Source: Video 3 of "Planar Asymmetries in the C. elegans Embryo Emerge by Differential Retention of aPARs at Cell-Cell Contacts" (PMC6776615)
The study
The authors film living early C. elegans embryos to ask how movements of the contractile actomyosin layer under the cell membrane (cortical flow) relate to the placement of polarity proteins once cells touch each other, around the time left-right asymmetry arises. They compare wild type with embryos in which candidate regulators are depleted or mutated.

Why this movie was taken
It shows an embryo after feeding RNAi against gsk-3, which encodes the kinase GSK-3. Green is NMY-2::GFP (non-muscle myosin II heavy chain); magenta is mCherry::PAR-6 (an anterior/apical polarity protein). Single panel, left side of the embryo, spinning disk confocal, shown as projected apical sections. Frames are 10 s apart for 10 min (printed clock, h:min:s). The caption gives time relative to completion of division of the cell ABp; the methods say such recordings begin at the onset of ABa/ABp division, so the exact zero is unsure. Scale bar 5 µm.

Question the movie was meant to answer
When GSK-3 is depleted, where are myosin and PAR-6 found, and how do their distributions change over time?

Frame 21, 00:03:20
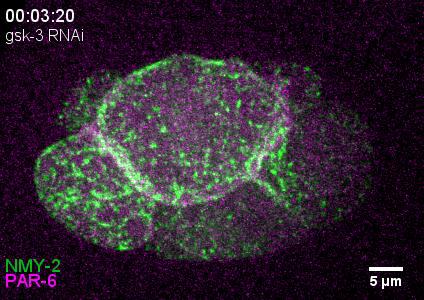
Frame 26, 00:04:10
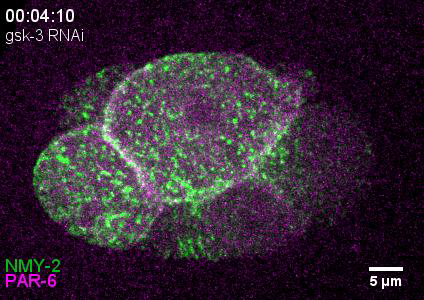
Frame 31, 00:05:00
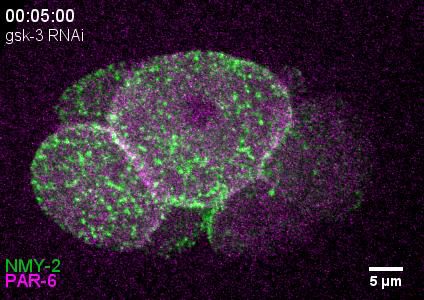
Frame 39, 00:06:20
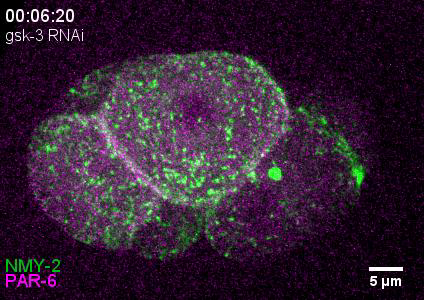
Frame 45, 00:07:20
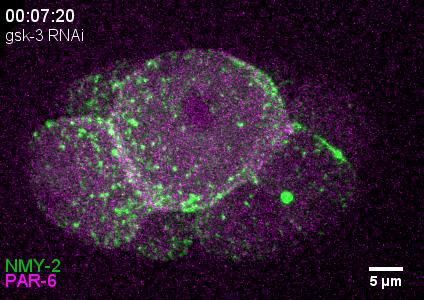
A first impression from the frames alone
No medial PAR-6 patch forms, although ABpl rebuilds plenty of cortical myosin. Seen: PAR-6 stays diffuse in ABpl's middle and linear at contacts through two episodes of abundant NMY-2 foci (about frames 21-40 and 52-61). The notes say the paper's wild-type movie forms a medial patch from roughly 03:30. Inference: the amount of myosin is not limiting here. Directed flow, coupling to PAR-6, or release of PAR-6 from contacts are better candidates. This is the movie's likely main phenotype, so it is important but not unexpected.

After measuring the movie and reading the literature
No central PAR-6 patch without GSK-3: already published
In one worm embryo depleted of the kinase GSK-3, the cell ABpl never gathers the polarity protein PAR-6 at the middle of its free surface within 10 minutes; this is the source paper's own result, and the movie does not show that the cell has enough myosin for the job.

In a normal embryo, ABpl pulls a myosin network toward the middle of its free surface and PAR-6 collects inside the resulting ring. The first reader saw no PAR-6 patch after GSK-3 depletion and inferred that myosin supply was not the problem.

The missing patch is real in the one gsk-3 PAR-6 movie: 8 of 8 key frames from 21 to 61 lack it. PAR-6 in the middle is 0.97-1.05 times the surrounding surface, and 0.90-1.10 however the outline is shifted, against 1.20-1.79 in wild-type patch frames. Two of two wild-type embryos have the patch. PAR-6 neither fades nor saturates. One gsk-3 embryo marked with PAR-3 also lacks a patch.

The myosin inference is not established. Two myosin episodes do occur, and late foci cover nearly as much area as in wild type (25-27% against 28-30%). In the first episode, though, foci cover 16-19%, ABpl is only 1.2-1.35 times as bright as other cells against about 2 in wild type, and the centre is dimmest. The paper measures medial myosin at about 40% of wild type in five embryos. What is clearly missing early is directed flow: 0.6-0.95 µm/min against 3.0-3.4, with 15 of 20 frame pairs converging against 17 of 17. That is seen; that lost flow causes the lost patch is inferred. Contact PAR-6 is also low after gsk-3 RNAi (Fig 5C), so reduced supply may contribute, and trapping at contacts fits poorly. The pac-1 mutant, with strong converging myosin and little medial PAR-6, is the better example of myosin not being enough.

All of the main result is in the paper: stated with this video cited, shown in Figs 1D, 4B and S3A, plotted in Figs 1E and 5F, and modelled in Fig 8.

One leftover lies past the plotted window. In frames 51-61 convergence returns in 10 of 10 frame pairs at about 60% of the wild-type rate, without a patch. This counts against flow being the whole explanation, or it may be a delayed start cut off by the end of the film. At the same clock time wild type and pac-1 converge less, but cell-cycle stage is not matched. It is one embryo and justifies longer filming, no more.

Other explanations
1. Myosin amount not limiting (first reader's inference): not shown by this movie; about 25%. Against: ABpl brightness relative to other cells is well below wild type and medial NMY-2 is about 40% of wild type (Fig 5E, n=5). For: foci number is normal and late foci area nearly wild type; cdc-42 RNAi, with about 58% of medial NMY-2, still makes a myosin ring and PAR-3 patch, so partial loss alone need not block transport. Untested: a graded myosin reduction.
2. PAR-6 trapped at contacts (failed release): about 10%. Contact PAR-6 persists, but is below wild type in gsk-3 RNAi and above it in pac-1 (Fig 5C).
3. Too little cortical PAR-6 to carry: about 40% as a contributor (Fig 5C). Untestable across movies with unknown display scaling.
4. Delay rather than failure: about 20%. Convergence is strongest in the last 100 s and the film stops. In wild type a patch appears about 70 s after fast inflow starts, and the paper gives a 50 +/- 7 s lag, so absence after 100 s of slower inflow is only mild evidence against.
5. Artefact (bleaching, clipping, focus, outline choice): under 5%.

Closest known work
PMC6776615 (source, opened): same observation, cell and treatment, quantified; only the late myosin rise (frames 51-61) is left over, and it is one embryo. PMC10238861 (opened passages): zygote PAR-1, PAR-2 and PAR-6 follow cortical flow with coupling generally above 0.7, and membrane-association stability decides segregation; no GSK-3, different stage. PMC8641948 (abstract only): fly neuroblasts, unoriented pulses before sustained apical flow that goes with Par polarization. PMC5640629 (abstract only): mouse 8-cell embryo, actomyosin first, then a Par cap that excludes it.

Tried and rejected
Saturation, bleaching and outline choice as reasons for a missing patch: rejected. Raw brightness between movies: not used alone, display scaling unknown. cdc-42 patch index: magenta too dim (null 1.17-1.31). Video 9 index first cut off, rerun in a check. Foci counting on the magenta channel gave as many 'foci' as green (7-12 per 1000 px), so foci number is noise-prone; area, brightness and flow carry the myosin claims, and area may share part of this noise. Fine-texture red-green correlation: uninformative after the early frames (0.04-0.25). Cell shrinkage as source of late inflow: outline area 459 to 436 µm2, minor.

